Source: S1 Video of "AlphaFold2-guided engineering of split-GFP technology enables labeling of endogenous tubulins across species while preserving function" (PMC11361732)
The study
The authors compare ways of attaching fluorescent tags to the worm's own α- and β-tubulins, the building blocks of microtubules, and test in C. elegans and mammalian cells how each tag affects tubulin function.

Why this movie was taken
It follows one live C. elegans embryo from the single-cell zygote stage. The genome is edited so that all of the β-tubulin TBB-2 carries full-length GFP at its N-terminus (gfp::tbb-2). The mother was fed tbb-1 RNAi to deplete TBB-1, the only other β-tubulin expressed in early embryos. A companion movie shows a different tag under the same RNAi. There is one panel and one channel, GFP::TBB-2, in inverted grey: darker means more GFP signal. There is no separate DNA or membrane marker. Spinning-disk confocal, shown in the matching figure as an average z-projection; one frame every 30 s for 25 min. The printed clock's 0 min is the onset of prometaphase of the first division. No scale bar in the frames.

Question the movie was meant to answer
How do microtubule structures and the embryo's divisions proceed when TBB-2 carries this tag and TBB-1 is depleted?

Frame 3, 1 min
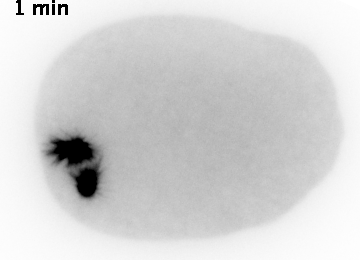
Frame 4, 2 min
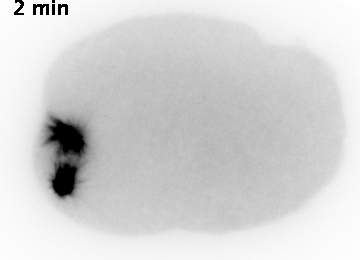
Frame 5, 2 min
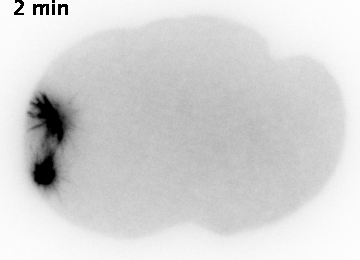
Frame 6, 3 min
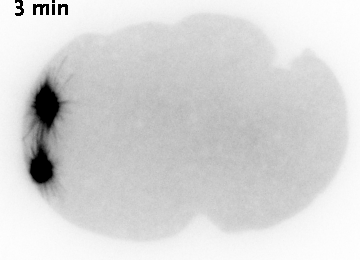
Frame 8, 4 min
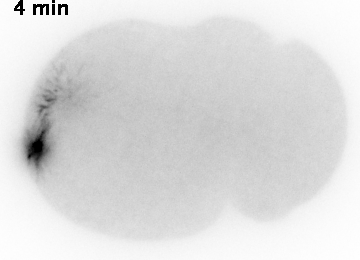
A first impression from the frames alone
The cortex contracts violently in the first mitosis but stays smooth in the second, although long asters are lacking in both. Seen: dents appear by about 1 min, deepen by 3 min and become an opposed constriction by 5 min. From envelope breakdown at about 17-18 min to 25 min the outline stays smooth and rounded, with equally short astral fibres. Inference: lack of asters alone does not explain the early contractions, which weakens the 'default contraction' reading in the notes. The first cycle may add polarising cortical flow, leftover pseudocleavage activity or earlier anaphase entry. The second may be held smooth by sustained CDK1 activity.

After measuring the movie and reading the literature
Embryo buckles as the first spindle elongates
In one worm embryo with crippled microtubules, the surface buckles as the first mitotic spindle elongates and breaks down; the recording ends before the second mitosis reaches that stage, so its smooth surface does not show that the second mitosis behaves differently.

The test that would decide this cannot be run: the movie ends before the embryo leaves its second mitosis, there is one embryo, and no DNA, myosin or CDK1 marker.

What is seen. The embryo buckles in the first mitosis, with dents up to 26 px at frame 6 against 1-3 px on smooth outlines, and stays smooth in frames 33-50. The reader was right on both. Fibres are about equally short before the spindle disperses (median reach 10-12 px in frames 1-4, 6 and 44-50), but reach 18-32 px in frames 7-8. The first spindle is saturated and the late signal bleached.

The two mitoses are not compared at the same stage. Dents deepen as the poles move from 32 to 64 px (frames 3-6), in the 1 elongation recorded, and persist as the spindle disperses. In the second mitosis tubulin enters the nuclear areas at about 18-19 min; the upper poles then converge to 18-23 px and their signal still rises at the end. Elongation is never recorded.

Controls. Of 6 spindles in S2 and S9, 3 cleanly show outline change only at or after elongation, 1 agrees but is noise-limited, 2 cannot be separated from a neighbour's furrow, and none contradicts. One clean case, S2 AB, is in the second cycle; both S2 second-cycle spindles converge before elongating, the phase in which the mutant movie stops. S7D shows furrows with histone-marked anaphase.

Against this reading. Only two frames precede clear elongation in S1, and slight outline changes begin at frames 2-3. Late roughness (1.2-1.5 px) overlaps those frames. Nuclear-area signal drops in frames 48-50, possibly early exit, possibly focus. Pole separation shrinks after frame 6 and may include rotation. Anaphase is therefore inferred.

Known work fits. Nearly microtubule-free zygotes begin contracting after mitotic exit, and zyg-9 embryos form an ectopic furrow far from a small posterior spindle (PMC9799973). Onset of contractility serves as an anaphase marker (PMC13104992). I put the stage explanation at about 85%.

So this contrast does not weaken the default-contraction reading. The reader's suggestion that the second mitosis is held before exit is the likely answer, but its cause, checkpoint or CDK1, is untested. Fig 2E pictures both shapes without discussing the contrast. What is left as new is only a smooth outline during about 5.5-6.5 min of an unfinished second mitosis in one embryo.

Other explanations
1. Cycle-specific cortical competence (polarising flow or pseudocleavage machinery absent in the second cycle). For: the dents form far from the spindle, as polarity-biased furrows do; mutant second exit never seen. Against: not needed, and S2 AB contracts after elongation in its second cycle. As main cause about 8%; as a modifier, untestable.

2. Leftover pseudocleavage. Against: frame 1 is the smoothest first-mitosis frame and dents grow with elongation; PMC9799973 places pseudocleavage before mitosis. About 3%. Nothing before frame 1 is filmed.

3. Imaging artefact. Against: silhouette dents are 26 px against 1-3 px, and the 25-min DIC panel shows a rounded, unfurrowed embryo. Dents facing the viewer, and bleaching of faint fibres, are not excluded. About 2%.

4. Failing embryo unable to contract. Against: spindles keep growing to frame 50. Cortical exhaustion untested. About 2%.

5. 'Sustained CDK1' is the likely molecular form of the stage explanation, not a rival; not measured.

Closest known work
NEAREST: PMC9799973 (opened; passages). Same: contractility follows mitotic exit with microtubules nearly gone; zyg-9 embryos with a small transverse posterior spindle show suppressed posterior and enhanced anterior contractility with an ectopic anterior furrow. It credits Hird and White 1993 and Werner 2007 (not opened). Differs: no tagged-tubulin strain and, in passages read, no second mitosis after failed cytokinesis.

PMC13104992 (opened; passages): onset of cortical contractility marks anaphase in two-cell embryos, or a persistent membrane bleb in zyg-1(RNAi); crediting Essex 2009 (not opened). Different purpose and strain.

PMC7401816 (opened; passages): asters near the cortex accelerate furrowing.
PMC12188313 (opened; passages): models centrosome distance and ECT-2.
PMC7290841 (opened; passages): C. elegans embryos are checkpoint-competent.
PMC10511039 (opened; passages): gfp::tbb-2 strain source; nothing on contraction there.

LEFT AS NEW: only that this one embryo stays smooth for about 5.5-6.5 min of an unfinished second mitosis. No new principle.

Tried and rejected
- First S2 threshold failed in frames 1-8 (bright spindle raised the reference; areas down to 30k px); replaced.
- Minimum-based nuclear lucency picked up the embryo edge; replaced by fixed discs. Discs in S2 AB were contaminated by asters.
- S9 outline roughness reached 5.9 px in interphase (frame 10), so its second cycle is not counted as clean.
- P1 cells dropped: AB furrowing moves the whole outline.
- My first draft called fibre lengths unequal in general; the measurement shows them equal before dispersal, and this was corrected.
- My first draft counted both cycles of both controls as supporting; narrowed to 3 of 6 spindles clean.
- High-gain view of frames 45-50 was uninformative.

